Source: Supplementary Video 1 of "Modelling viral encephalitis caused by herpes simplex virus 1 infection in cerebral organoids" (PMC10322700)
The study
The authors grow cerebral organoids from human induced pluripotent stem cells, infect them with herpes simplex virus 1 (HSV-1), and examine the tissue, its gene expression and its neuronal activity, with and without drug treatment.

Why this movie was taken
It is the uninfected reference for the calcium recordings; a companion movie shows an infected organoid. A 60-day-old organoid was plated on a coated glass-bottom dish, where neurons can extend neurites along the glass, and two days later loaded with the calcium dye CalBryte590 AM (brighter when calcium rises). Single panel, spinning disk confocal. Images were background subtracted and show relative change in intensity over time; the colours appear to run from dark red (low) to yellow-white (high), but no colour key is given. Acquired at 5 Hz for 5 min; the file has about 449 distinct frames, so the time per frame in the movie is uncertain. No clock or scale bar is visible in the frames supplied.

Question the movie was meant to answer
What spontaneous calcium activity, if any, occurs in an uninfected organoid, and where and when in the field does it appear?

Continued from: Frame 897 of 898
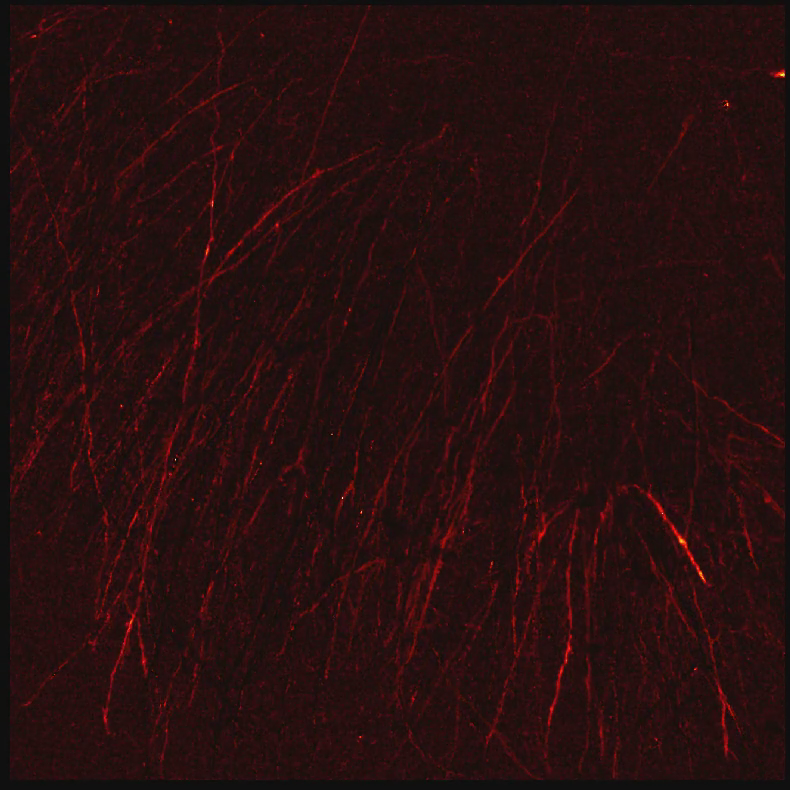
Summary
Neurons have extended long, mostly parallel neurites over the glass, and these neurites show repeated calcium rises. Spikes probably open calcium channels along each process, shared synaptic input recruits many neurons, and pumps and exchangers restore low calcium as firing stops. Ten full bursts peak near frames 49, 155, 241, 319, 397, 479, 555, 665, 765 and 869, each lighting about 70–90% of the active field. They are 76–110 frames apart (mean 91), or roughly 30 s if the file spans the 5 min recording and 9 s if each distinct frame is 0.2 s. Between bursts the field falls to lulls, as at frames 195, 273, 349, 429, 509, 587, 691 and 793. After every burst except the last, which the recording cuts short, a partial event lights about 40–60% of the active field. Five of these lead into the next burst after a dip; four (frames 91, 599, 705, 807) fade close to the lull first. Falls are quicker than build-ups and only somewhat slower than calcium clearance after a single neurite's transient, so most neurons probably stop spiking within a short window. Participants change, and activity shows no rundown.

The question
The movie clearly shows spontaneous calcium activity in this uninfected organoid: recurrent collective bursts plus individual neurite activity. Bare glass does not follow the bursts and the field does not drift, so they are not an imaging artefact. Bursts are densest in the left and lower bundles; the sparse upper-right region contributes only a few processes but in the same rhythm. Frames 155, 397, 555 and 869 show broad recruitment, and frames 195, 429 and 793 the lulls. Frames 9 and 349 show individual activity. In the infected companion movie only isolated neurites light up and no field-wide burst occurs, but it is one organoid with fewer visible neurites and unknown display scaling.

It only partly answers where activity begins. Most parts of the field rise within one distinct frame of each other, with no consistent travelling front, so the origin is either too fast to resolve or outside the field. Cell bodies are not clearly visible, and background subtraction may hide them or steady calcium. Absolute timing is uncertain, and one field cannot establish synaptic coupling or typical organoid behaviour.

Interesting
1. Burst spacing falls into two groups. The first partial event peaks 40–54 frames after each burst. If it carries through, the next burst peaks 32–36 frames later (five cycles); if it fails, 60–66 frames later (four cycles), usually after another partial event or shoulder. The network may recover on a fairly fixed schedule and sometimes miss one attempt. In excitatory rat cortical cultures, modelling assigned the quenching of single network spikes to synaptic depression and the longer silences to cellular adaptation (PMC3795681). Confidence: high for the timing, low for the mechanism. Test: stimulate at different intervals after a burst, with and without inhibition blocked.

2. Some neurites keep their own clock. One long central neurite has thirteen sharp transients, in lulls (frames 83, 345, 435, 613, 783), in build-ups (frames 215, 295, 527) and once as a burst falls (frame 673), with almost no relation to overall activity. It is neither a steady leader nor a follower. The arched process at lower right mostly lights late or between bursts, but also at the burst near frame 553. Their neurons could be intrinsically active or driven by other inputs. Confidence: high that they differ, low on cause. Test: block glutamate receptors and see which transients survive, then patch their somata.

3. A lone neurite transient rises along the whole visible process together, then decays with a time constant of about 5–7 frames, while bursts stay elevated for tens of frames. Bursts are therefore probably trains of spikes rather than one spike each. Confidence: moderate, because the display is not calibrated. Test: voltage imaging, or a faster calcium indicator, on the same neurites.

